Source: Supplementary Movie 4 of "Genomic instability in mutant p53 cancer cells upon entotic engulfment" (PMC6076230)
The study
The authors mix fluorescent human cancer cells that differ in p53 status and film cell-in-cell structures, in which one cell is enclosed by another (the outer one is called the host), to learn what happens to both cells.

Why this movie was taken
It is one of a set of live recordings used to follow inner and host cells after engulfment. The cells are A431 co-cultures of control cells (mutant p53 R273H) and CRISPR p53 knockout cells, labelled with eGFP (green) or mCherry (red). The colours mark which cell is which; they are not reporters of p53 or of DNA. Here the host is red and the internalised cell is green; which p53 status each has is not stated for this movie. Single panel, wide-field fluorescence on a Nikon Biostation. Imaging began 24 h after seeding, with images every 10 min for up to 72 h; this clip has 35 frames, and the part of the recording it covers is not stated. No clock or scale bar is visible in the frames.

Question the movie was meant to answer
What becomes of the internalised cell and of its host over time?

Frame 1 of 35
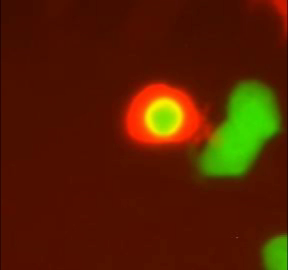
A cell-in-cell pair has already formed: an mCherry-labelled A431 host completely encloses a living-looking, eGFP-labelled A431 cell. How it formed is not shown. A431 cells can make such pairs by entosis, in which RhoA-driven contraction lets one cell push into another, but mutant p53 A431 hosts have also been reported to move toward and actively engulf their neighbours [PMC12218370]. The inner cell then sits in a host-derived vacuole, which can recruit LC3 and fuse with lysosomes, killing and digesting its occupant. Inner cells can also survive, divide or escape, and hosts can fail division or die [PMC6490704]. The recording asks which of these fates each partner meets; the labels identify the cells but do not report p53.

The inner cell is a smooth sphere with strong, continuous eGFP, so it has kept its cytosolic protein and shows no fragmentation or digestion. Its round outline fits a cell cut off from the substrate inside a vacuole. Both labels coincide at its rim, probably because wide-field imaging adds light from overlapping host cytoplasm, so this is not evidence of fusion. The host is compact and domed, with faint mCherry strands that reach and overlap the edge of a neighbouring eGFP cell, perhaps retraction fibres or thin protrusions still in contact. The neighbours are spread and angular, as adherent cells should be. The host's compactness could reflect weak spreading, early mitotic rounding or stress; one frame cannot decide.

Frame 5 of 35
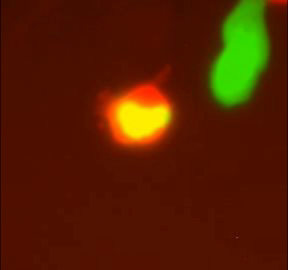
The inner cell stops being a passive sphere and changes shape inside its host over four successive frames. It stays nearly round through the first half, then becomes lobed and indented and shifts against one side of the host, where eGFP reaches almost to the edge. This could be the inner cell's own actomyosin-driven blebbing or crawling, or the host and its displaced nucleus, perhaps under the mCherry-rich cap, squeezing the vacuole. eGFP remains strong and unfragmented, so digestion is not evident, and escape has not occurred. The real time this takes is uncertain: images were recorded every 10 min, but the clip may not show every one.

The host becomes slightly more compact, the area of the pair falling by about a sixth, while it extends and withdraws short protrusions on different sides. That makes mitotic rounding less likely and suggests it is alive and contractile. mCherry now overlaps the whole inner cell, probably because host cytoplasm thickened above or below it; in wide-field this does not show mixing. The neighbouring eGFP cells crawl away, drawing in a trailing tail, leaving the pair without visible contact.

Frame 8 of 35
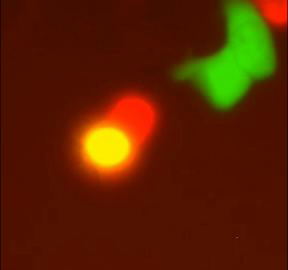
The inner cell pushes outward, stretching its host's edge, and is then drawn back under host cytoplasm, all within three frames. Two eGFP lobes first bulge at the host's edge. One shrinks as the other swells into a smooth dome, as if cell contents were flowing into the leading bulge. Actomyosin contraction in either cell could drive this. By the last frame the inner cell is a compact sphere, with mCherry across it and around its rim.

The host probably never opened. mCherry over the outer half of the bulge is weak but not absent: it is about as strong as over the centre of the fully enclosed sphere in the first frame, and well above that of eGFP cells outside any host. A host layer stretched thin over the bulge would give this, although glow from the bright host body adds to it, and a brief opening cannot be excluded. The later return of mCherry would then be that layer thickening again, or the pair rolling so that the two overlap. Strong, unbroken eGFP argues against digestion so far. The host's remaining body becomes a smooth, elongated lobe without protrusions, showing its cytoplasm pushed to one side.

The neighbouring eGFP cells are not simply leaving: one extends a protrusion toward the pair without visible contact.

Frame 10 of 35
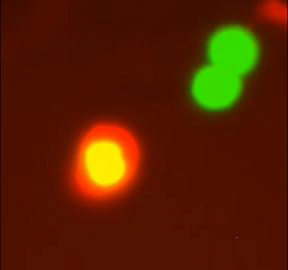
The host gathers its cytoplasm around the inner cell again, so the captive returns well inside it. Over two frames, an mCherry-rich lobe appears on the side where the inner cell had bulged, then merges with the rest of the host into one rounded body with mCherry on every side. Cortical contraction probably drives cytoplasm around the vacuole, although rolling of the pair could contribute. This makes a host that was stretched and recovered more likely than chance overlap of two separate cells.

The inner cell lengthens, then gains a shallow dent on one side, so it is still deformable. The host or its nucleus may be pressing on it; one slight dent does not establish division. Its strong, unbroken eGFP still gives no sign of digestion.

The two neighbouring eGFP cells withdraw their protrusions and become touching spheres. They were already separate, so this is not one cell dividing; near-synchronous mitotic entry of sisters is possible, as is shared loss of adhesion.

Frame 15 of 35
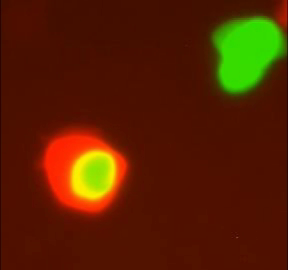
The host respreads around its captive over five frames. It sends out ruffled, mCherry-labelled protrusions, one long and transient, then draws them in as its body becomes broad and angular. Renewed adhesion and actin-driven spreading probably power this, and the host's earlier compaction has ended without visible division.

The inner cell rounds up midway, then is slightly lengthened again as it lies close to one host edge; it stays intact and fully enclosed. It also looks a little wider than before, through growth, flattening or blur. Over its centre mCherry falls from a small patch to a broad area, probably because the flattening host thins above and below the vacuole while thicker cytoplasm still overlaps its sloping sides. A deepening vacuole could contribute. Since this thinning occurs without release, the weak mCherry over the earlier bulge need not mean the host had opened. eGFP remains bright, though its saturation could hide modest loss.

One spherical eGFP neighbour splits into two lobes in one frame, each flattened across the split, which suggests cytokinesis, although blebbing is possible. A frame later the other sphere has given way to an elongated piece with little more than half its area beside an enlarged cluster. It may have divided too, with one daughter hidden by overlap, or may simply be partly covered. The group then gathers into one cluster.

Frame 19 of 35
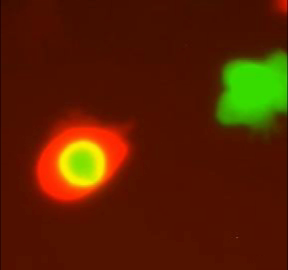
The pair settles into a stable enclosure: the inner cell becomes an almost perfect sphere and moves from the host's edge toward its middle, mostly in the first one to two frames. It no longer bulges or dents, so the forces that deformed it earlier have eased or balanced. Its own contractility may have fallen, the spread host may now press evenly on the vacuole, or the cell may be preparing to divide. mCherry forms a nearly even ring over it, as expected if host cytoplasm surrounds the vacuole symmetrically. This weighs against imminent escape, but rounding alone does not show death: eGFP stays bright and unbroken, with no shrinkage that would suggest digestion.

The host remains alive and motile. It lengthens along one axis, and its faint ruffles fade and return before it extends a thin protrusion toward the neighbours, probably by actin polymerisation. It barely travels and shows no furrow.

The neighbouring eGFP cells stay compact, then spread thin lamellae and shift quickly in the last two frames, so adhesion recovers and their earlier rounding was not death.

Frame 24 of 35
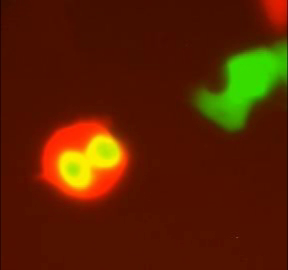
The inner cell divides inside its living host. It stays an almost perfect sphere for four frames, then in the next becomes two similar, smooth lobes joined by a narrow neck. This fits cytokinesis: after chromosomes separate, an actomyosin ring pinches the cell in two. Each lobe is about three quarters as wide as the parent, close to what halving a sphere's volume predicts, and both keep bright eGFP. Apoptotic fragmentation or the unequal bulging seen earlier fits less well, although complete separation is not yet shown. The sphere before it is not itself proof of mitosis: it lasted many frames, whereas the neighbour that split earlier was spherical in only one. Mitotic rounding therefore probably occupied only its last part, the rest reflecting a confined cell with nothing to spread on. The sphere's width is steady up to the split, so any mitotic swelling was too small to see.

Enclosure thus has not blocked this cell's division, and it must be viable. The host keeps changing protrusions and outline but shows no furrow, then becomes rounder as the daughters push one lobe near its edge. Both lobes still appear enclosed. A neighbouring eGFP cell extends a lamella toward the pair without contact.

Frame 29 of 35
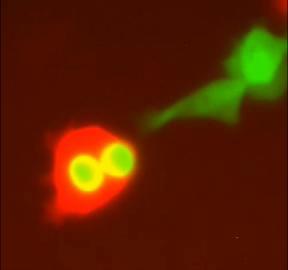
The division holds: the inner cell has become two lasting, similar daughters, which strengthens cytokinesis over blebbing or apoptotic fragmentation. By the next frame the flattened lobes round up, then remain paired at a narrow junction for the rest of the interval. A midbody bridge may still link them, since abscission often lags furrowing by an hour or more, but simple contact would look similar. Neither daughter spreads, probably because the vacuole gives them little to adhere to. Their bright, unbroken eGFP gives no sign of digestion.

One daughter lies against the host's edge from the first frame after the split, and mCherry gradually thins over its outer side. The host is probably stretched there: the mCherry that remains is about as strong as over the centre of the earlier, fully enclosed sphere, and a faint fringe persists outside, so escape is not shown. The host first retracts two protrusions and rounds, then becomes angular and ruffles mainly away from that daughter, so it is still alive and motile without dividing.

A neighbouring eGFP cell thins into a long protrusion that approaches the pair but leaves a gap.

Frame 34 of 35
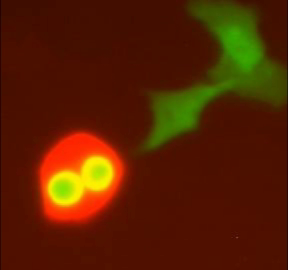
The host brings both daughters back inside, so the edge-pressing one does not escape. Over five frames the daughters move together, farther than the host itself, and mCherry closes into an even ring over the edge daughter, mostly by the third. Cortical tension and cytoplasmic flow in the host probably recentre the vacuole, which supports stretching rather than opening at that edge. The daughters remain similar, round and touching ten frames after the furrow appeared. A midbody bridge or simple confinement could explain this; fibroblasts dividing without adhesion stall before abscission because they cannot pull apart [PMC5823655]. Their bright eGFP still gives no sign of digestion.

The host withdraws most of its ruffles, becomes smoother and shifts away from the neighbours. It shows no furrow or fragmentation, so it remains apparently intact; early mitotic rounding cannot be excluded.

The eGFP neighbours spread apart into at least three cells, one more than the two spheres seen earlier, as expected if at least one of those divided, although a cell may have entered from outside the field. The nearest almost reaches, and may briefly touch, a small point on the host after two frames. It then draws back and broadens before extending again, so engulfment of another cell is not shown.

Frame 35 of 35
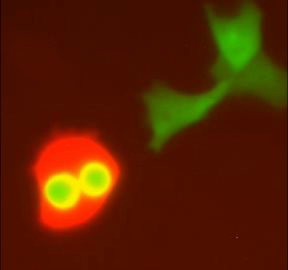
The host begins to protrude again, so its smoothing in the previous frame was probably a pause in ruffling rather than mitotic entry. In a single frame a faint mCherry fringe appears along one side, and its outline becomes more angular, with a shallow concavity beside one daughter. Renewed actin polymerisation and uneven adhesion probably drive this. The host shifts slightly farther from the neighbours and carries both daughters with it, as expected if they are held inside.

The daughters stay round, similar and touching, with bright eGFP. mCherry falls slightly over the centre of one, probably because the host thins there as it spreads. The nearest eGFP neighbour draws in its pointed tip and broadens, widening the gap.

The clip therefore ends with an inner cell that survived and divided, two daughters still enclosed, and a living host that has not visibly divided. Whether the daughters later escape or are digested, or whether carrying them disturbs the host's own division, remains unanswered here.

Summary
An mCherry-labelled A431 host carries a living eGFP-labelled cell, presumably in a host-derived vacuole, and the two deform each other. Order is given in frames, because real time is uncertain: 10 min per frame would make the clip 5 h 40 min, but companion clips described as lasting 8 or 20 h are too short for that interval, and a neighbour here goes from irregular to sphere to two lobes in successive frames. By frame 5 the inner cell goes from sphere to lobed shape. In frames 6 and 7 it bulges at the host's edge under what is probably a stretched host layer, and by frame 10 host cytoplasm surrounds it thickly, probably driven by cortical contraction. The host respreads and ruffles by frame 15, and the inner cell sits as a near-perfect sphere near its middle by frame 19. At frame 24 this sphere becomes two similar lobes in a single step, best explained by cytokinesis. The daughters round up and stay paired. One lies against the host's edge from frame 25 to 29 but is recentred by frame 34. At frame 35 both are still inside a living, protruding host that has shown no furrow. Neighbouring eGFP cells round, at least one probably divides, and they respread and approach without being engulfed.

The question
The movie answers this partly. The inner cell's fate within the clip is fairly clear: it survives and divides inside its host. Frame 19 shows the sphere, frame 24 the furrowed pair, and frames 29 and 35 two lasting, similar daughters with bright eGFP and no visible digestion. Each daughter is about three quarters as wide as the sphere, as near-equal halving predicts. No chromosomes are labelled, so mitosis is inferred from shape. The host also survives, and frames 15 to 35 show it spreading and ruffling without visible division. The later outcome is open: the daughters might escape, die or persist, and the host might divide normally, fail cytokinesis or die. The p53 status of each cell is unstated, so the movie cannot link these fates to p53.

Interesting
First, the host twice regains a cell pressing at its edge, by frame 10 and by frame 34. Both times the mCherry left over the bulge is about as strong as over the centre of the enclosed sphere, so the host probably stretched without opening. Host cortical tension may resist escape. I am fairly sure of the recovery, less sure of its cause, because rolling could contribute. Confocal stacks with a host membrane marker and acute ROCK or myosin inhibition would test it.

Second, the inner sphere is about a fifth wider in frame 19 than in frame 1. The widening is complete by about frame 15 and the width then stays steady to the split, so it is poorly explained by the 10 to 30% volume swelling that occurs within minutes of mitotic entry [PMC7423972]. It may have grown using nutrients reaching the vacuole, or changed from a tall to a flatter shape. The two daughters together have about the pre-division volume if all are taken as spheres, which argues against blur alone. Confidence is low without depth. Three-dimensional volume measurement with a FUCCI reporter would separate these.

Third, the daughters remain touching for all eleven frames after furrowing appears and move together. They may share one vacuole, retain a midbody bridge because they cannot crawl apart, as in fibroblasts dividing without adhesion [PMC5823655], or be held in two adjoining vacuoles. The pairing is certain, its cause is not. Labelled vacuole membrane, tubulin and CEP55, plus photobleaching of eGFP in one daughter, would distinguish them.

